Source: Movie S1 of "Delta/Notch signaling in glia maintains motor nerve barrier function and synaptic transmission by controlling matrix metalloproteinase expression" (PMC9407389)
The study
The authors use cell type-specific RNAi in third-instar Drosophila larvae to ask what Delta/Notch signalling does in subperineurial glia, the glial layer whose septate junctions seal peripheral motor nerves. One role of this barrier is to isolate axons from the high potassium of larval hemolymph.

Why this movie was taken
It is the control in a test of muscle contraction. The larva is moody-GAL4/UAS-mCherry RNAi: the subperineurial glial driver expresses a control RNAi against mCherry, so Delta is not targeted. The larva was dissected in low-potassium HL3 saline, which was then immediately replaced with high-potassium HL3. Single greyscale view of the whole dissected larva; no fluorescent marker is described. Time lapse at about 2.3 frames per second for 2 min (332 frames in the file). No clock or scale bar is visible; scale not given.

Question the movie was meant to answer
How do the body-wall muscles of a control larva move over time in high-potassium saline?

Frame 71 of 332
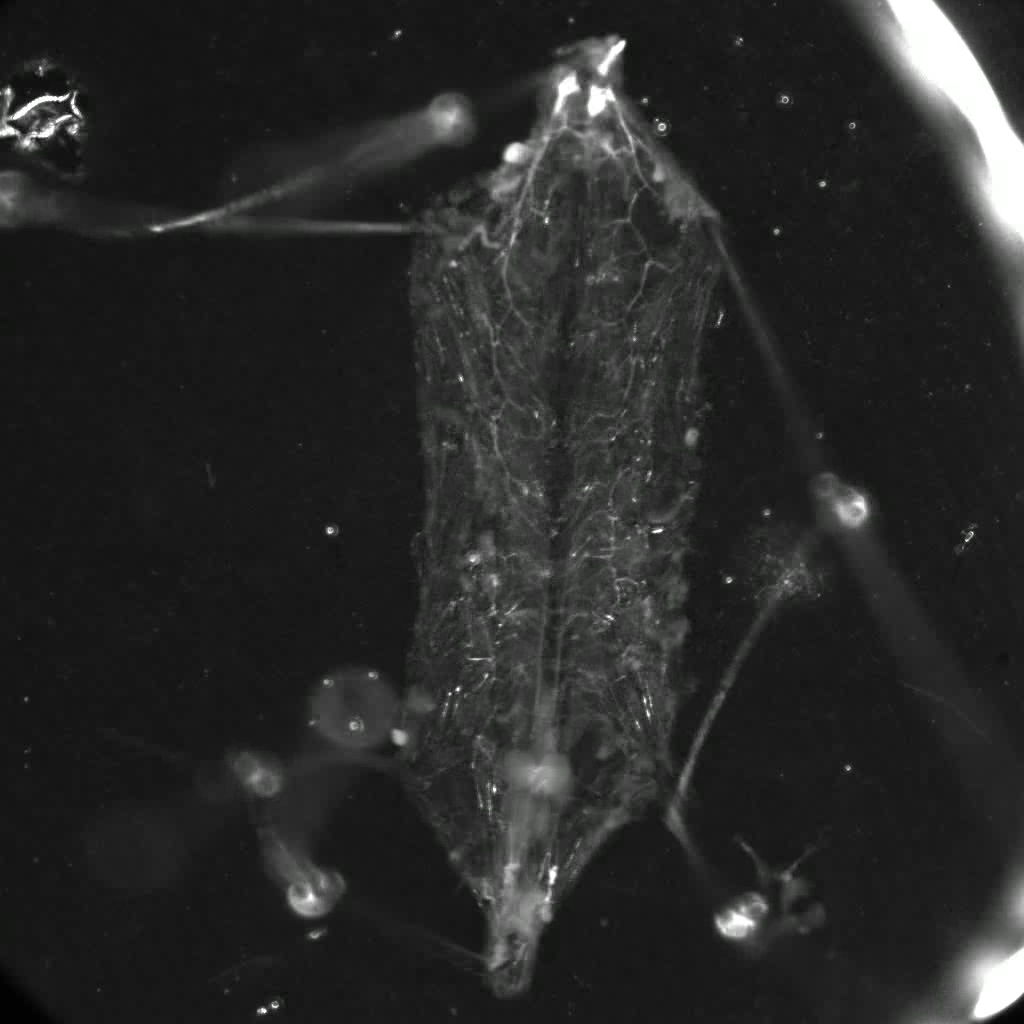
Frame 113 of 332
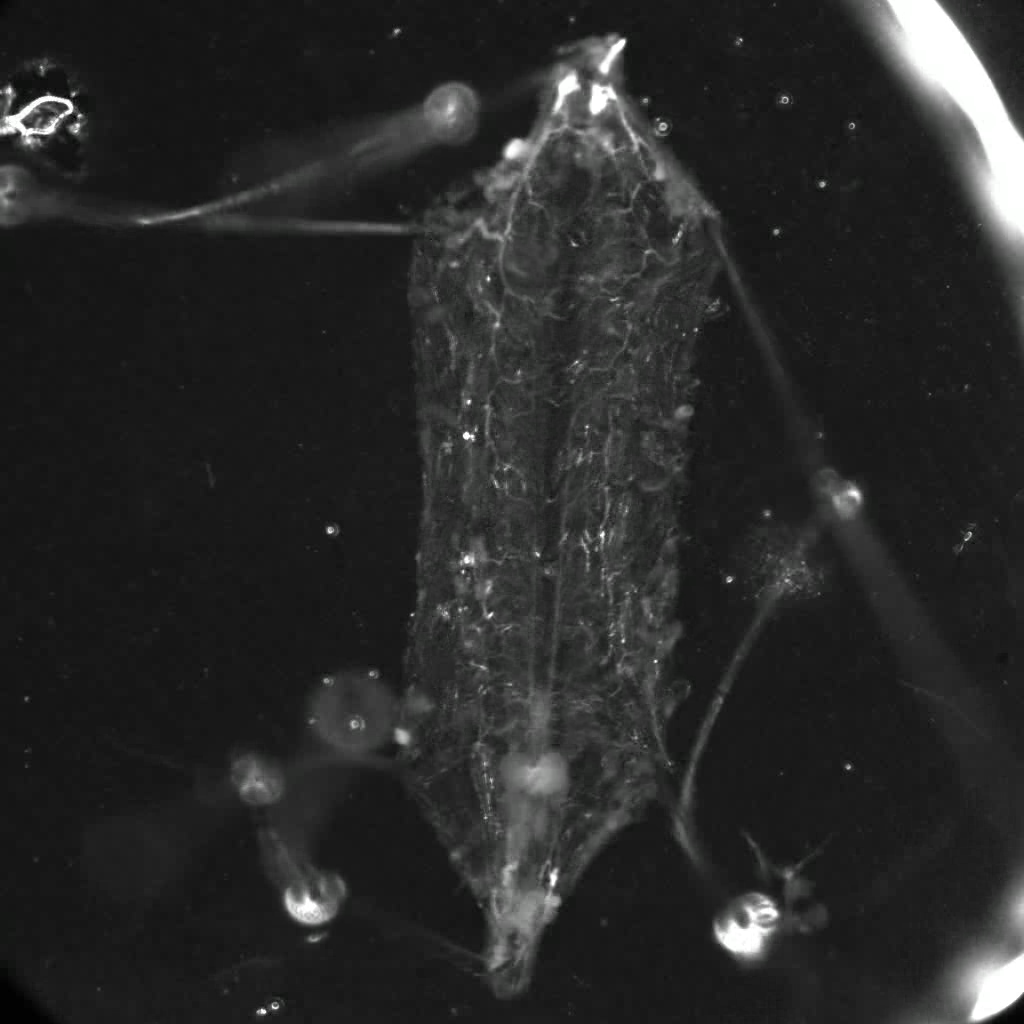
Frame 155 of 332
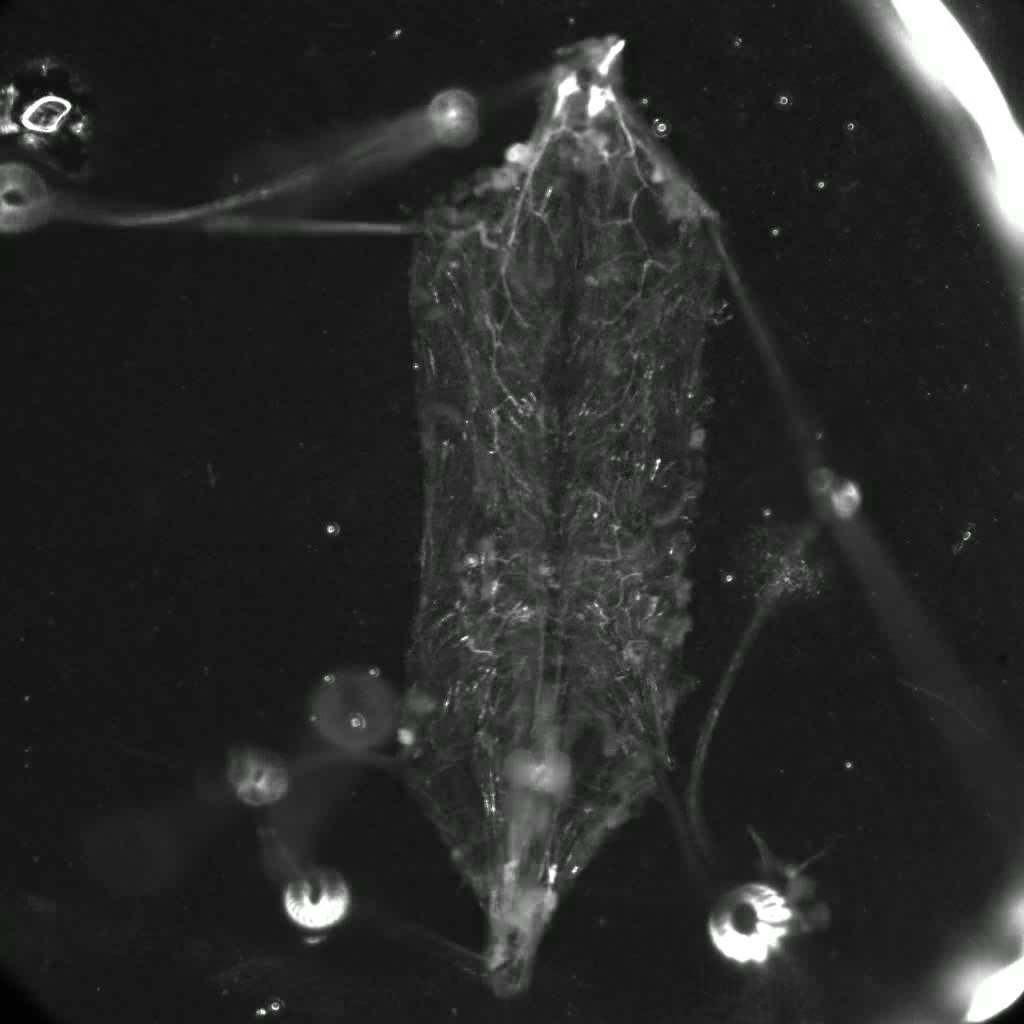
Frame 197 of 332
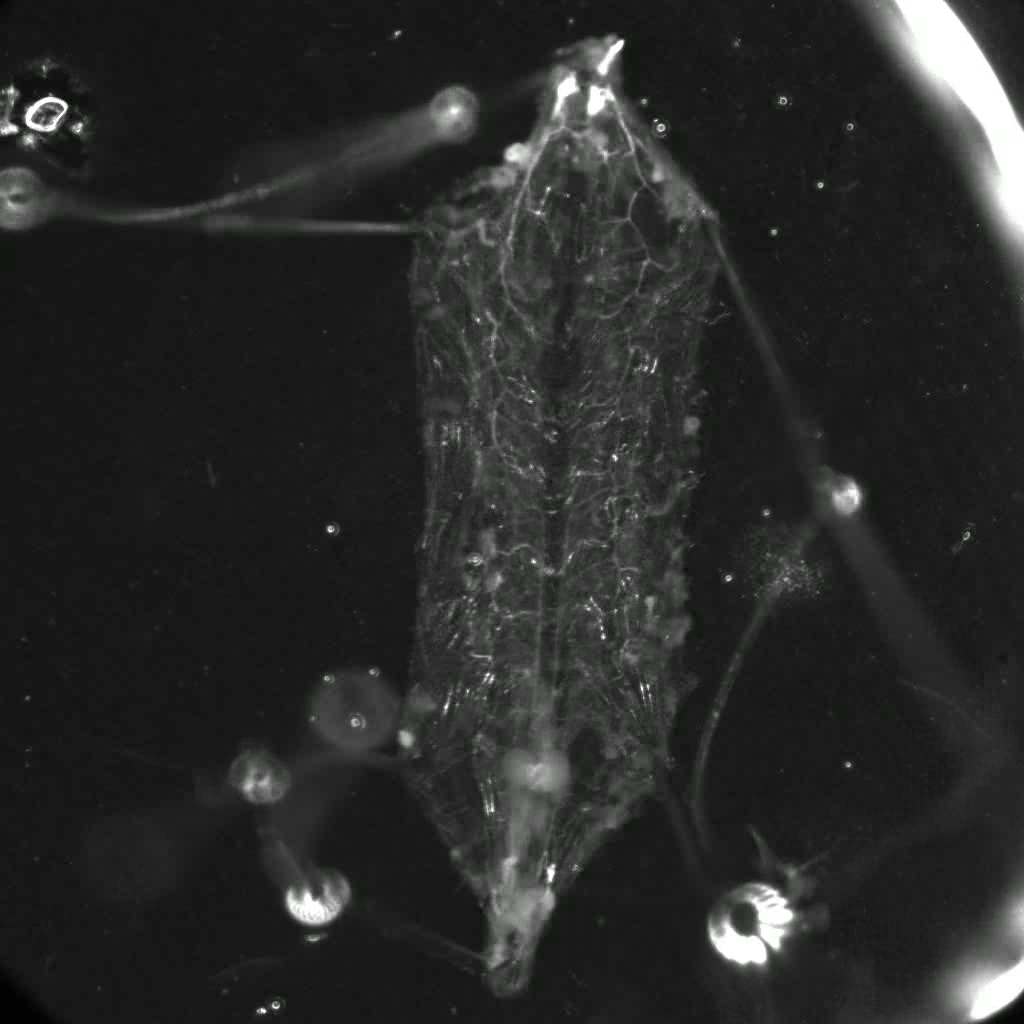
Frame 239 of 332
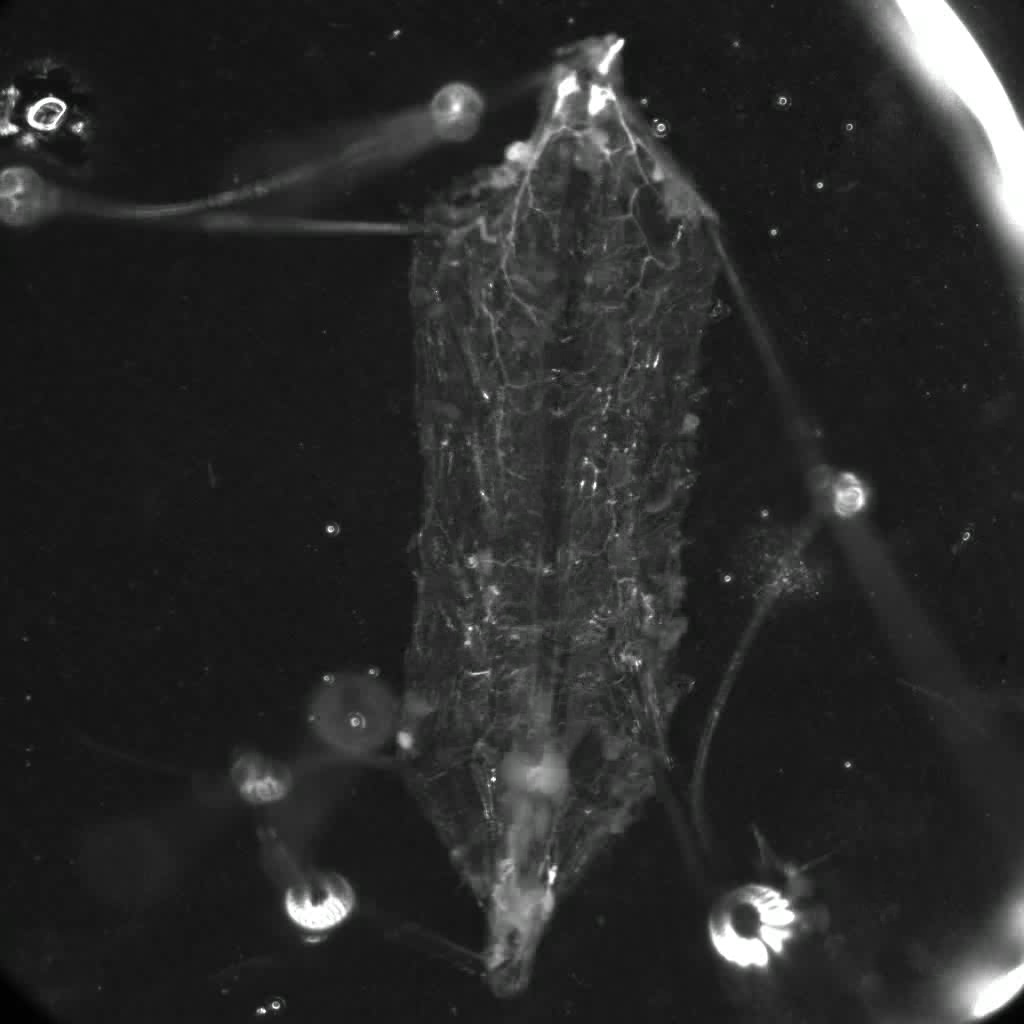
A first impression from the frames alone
The wave rhythm slows and pauses before fast, out-of-step twitching begins. Seen: successive shortening episodes begin near frames 58, 78, 95 and 137, so the last gap is about twice the earlier ones. Near-stillness follows from about frame 168, then from about frame 204 the mid-trunk wall reverses every 1-3 s with the sides out of step. Inference: this order could mean the central wave generator weakens first, and later twitches come from another source such as slowly depolarised axons or motor terminals. A spontaneous switch of motor programme is an equal alternative. Four intervals in one larva cannot establish a trend.

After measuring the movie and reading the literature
One larva's two sides stop moving together
In one opened fly larva in potassium-rich saline, the two sides of the middle body wall moved together in 18 of 24 early movements but only 6 of 21 later ones, after a near-still spell of about 8 seconds; no slowing came first, two other larvae did not do this, and the cause is untested.

No nerve was recorded, there is no low-potassium movie and no second movie of this genotype, so every statement about cause here is untested.

The larva is opened and pinned, tail up; brain lobes and cord remain in place. High-potassium saline arrives at frames 25-27. The first reader saw waves slowing, a pause, then fast twitching with the sides out of step, and suggested that the central wave generator fails before peripheral firing starts.

I measured wall motion on each side by optical flow, which recovered artificial shifts well. The slowing is not there: speed peaks before the pause are 16, 22, 19 and 15 frames apart, and the supposed long gap contains a large bout at 103-115. The quiet spell is real but happens once: 0.41 px per frame at 168-186, against 1.66 at 204-239. Reversals become only modestly more frequent, about one 3-px turn every 3.5-4 s, and this fades after frame 250.

What holds is the loss of left-right matching in the middle and anterior trunk. Movements with a partner on the other side fall from 18 of 24 to 6 of 21, and correlation from 0.73 to 0.18. The drop appears in all 18 regions tested, but toward the tail it is small (0.73 to 0.57, or 0.80 to 0.73 near the midline), and one early window, at low motion, was already uncorrelated.

It does not repeat: 0 of 3 other movies. S3 stays at 0.84-0.87 and S4 goes from 0.71 to 0.87; S2 hardly moves and cannot test it. S3 and S4 differ in genotype.

Late movements are not point twitches: 19 of 19 span many levels, though passive pull may contribute, and ordered timing does not separate late (14 of 19) from early (12 of 22) movements. The simplest account is a change of ordinary central programme. Isolated larval nervous systems in normal saline are inactive 27% and asymmetric 20% of the time, with asymmetry confined to anterior segments (PMC4637366), which fits the surviving tail coupling. The long duration fits less well. Peripheral firing is not excluded in this larva.

The paper reduces each larva to one mean speed and plots only that (Fig. S7); Figs 3, 4 and 5 show no movement. It reports neither pause nor uncoupling. This is one unrepeated example of motor variability, of low interest beyond a reminder that mean speed does not measure coordination.

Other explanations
A) Central generator fails first, then depolarised axons or terminals drive twitches (first reader; about 14%). For: uncoupling begins about 65-75 s into high K+. Against: no slowing; late movements span many levels; tail coupling survives; S3 and S4 end more coupled or as coupled as they began. Not excluded in this larva.
B) K+ slowly raises central excitability and favours asymmetric output (about 18%). For: muscarinic drive potentiates asymmetric activity anteriorly (PMC9018013). Against: a different manipulation; not seen in S3 or S4.
C) Mechanics or artefact (about 8%): changed attachment, flow error, or less shared passive pull. For: correlation is higher near the midline than at the lateral edge (for example 0.80 against 0.49 early, rows 480-620), as passive coupling would give; right mid-body tracks cross, so integrated strain is unreliable there. Against: the drop is in 18/18 regions; background motion is near zero outside keyframes; late strokes are as large as early ones.

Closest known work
Nearest, passages read: PMC4637366. Same: forward and backward waves, inactivity and bilaterally asymmetric activity as spontaneous states, asymmetry anterior to A5. Differs: isolated CNS, calcium imaging, 5 mM K+. Left as new: only that one semi-intact larva in 90 mM K+ shows such a sequence in wall movement, with a long uncoupled period.
PMC9018013 (passages read): oxotremorine potentiates anterior asymmetric activity; different manipulation.
PMC12088524 (passages read): programme diversity, transitions and quiescence in isolated CNS and a model; no raised K+.
PMC3628981 (passages read): rhythmic activity in dissected larvae at 5 mM KCl; no high-K+ test in the passages seen.
PMC7479103, PMC10112903 and PMC6510531: search results only, not opened.

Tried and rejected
Frame-difference energy was dominated by keyframe jumps. Spectral mean frequency hardly separates 38-167 from 204-332 (left 0.235 vs 0.315 Hz, right 0.293 vs 0.335 Hz). Integrated strain drifts and tracks cross on the right. Hand-chosen wave windows gave ordered timing in 9/18 late and 8/12 early cases, no separation; an automated count gave 14/19 and 12/22, so timing order does not tell early from late. My earlier statement that matching is poor at nearly every level was too wide: by velocity, tail-ward rows stay coupled. Lags of -5 to +5 frames do not restore correlation at 204-250 (at most 0.25). One script stopped on an index error after its validation lines and was rerun.

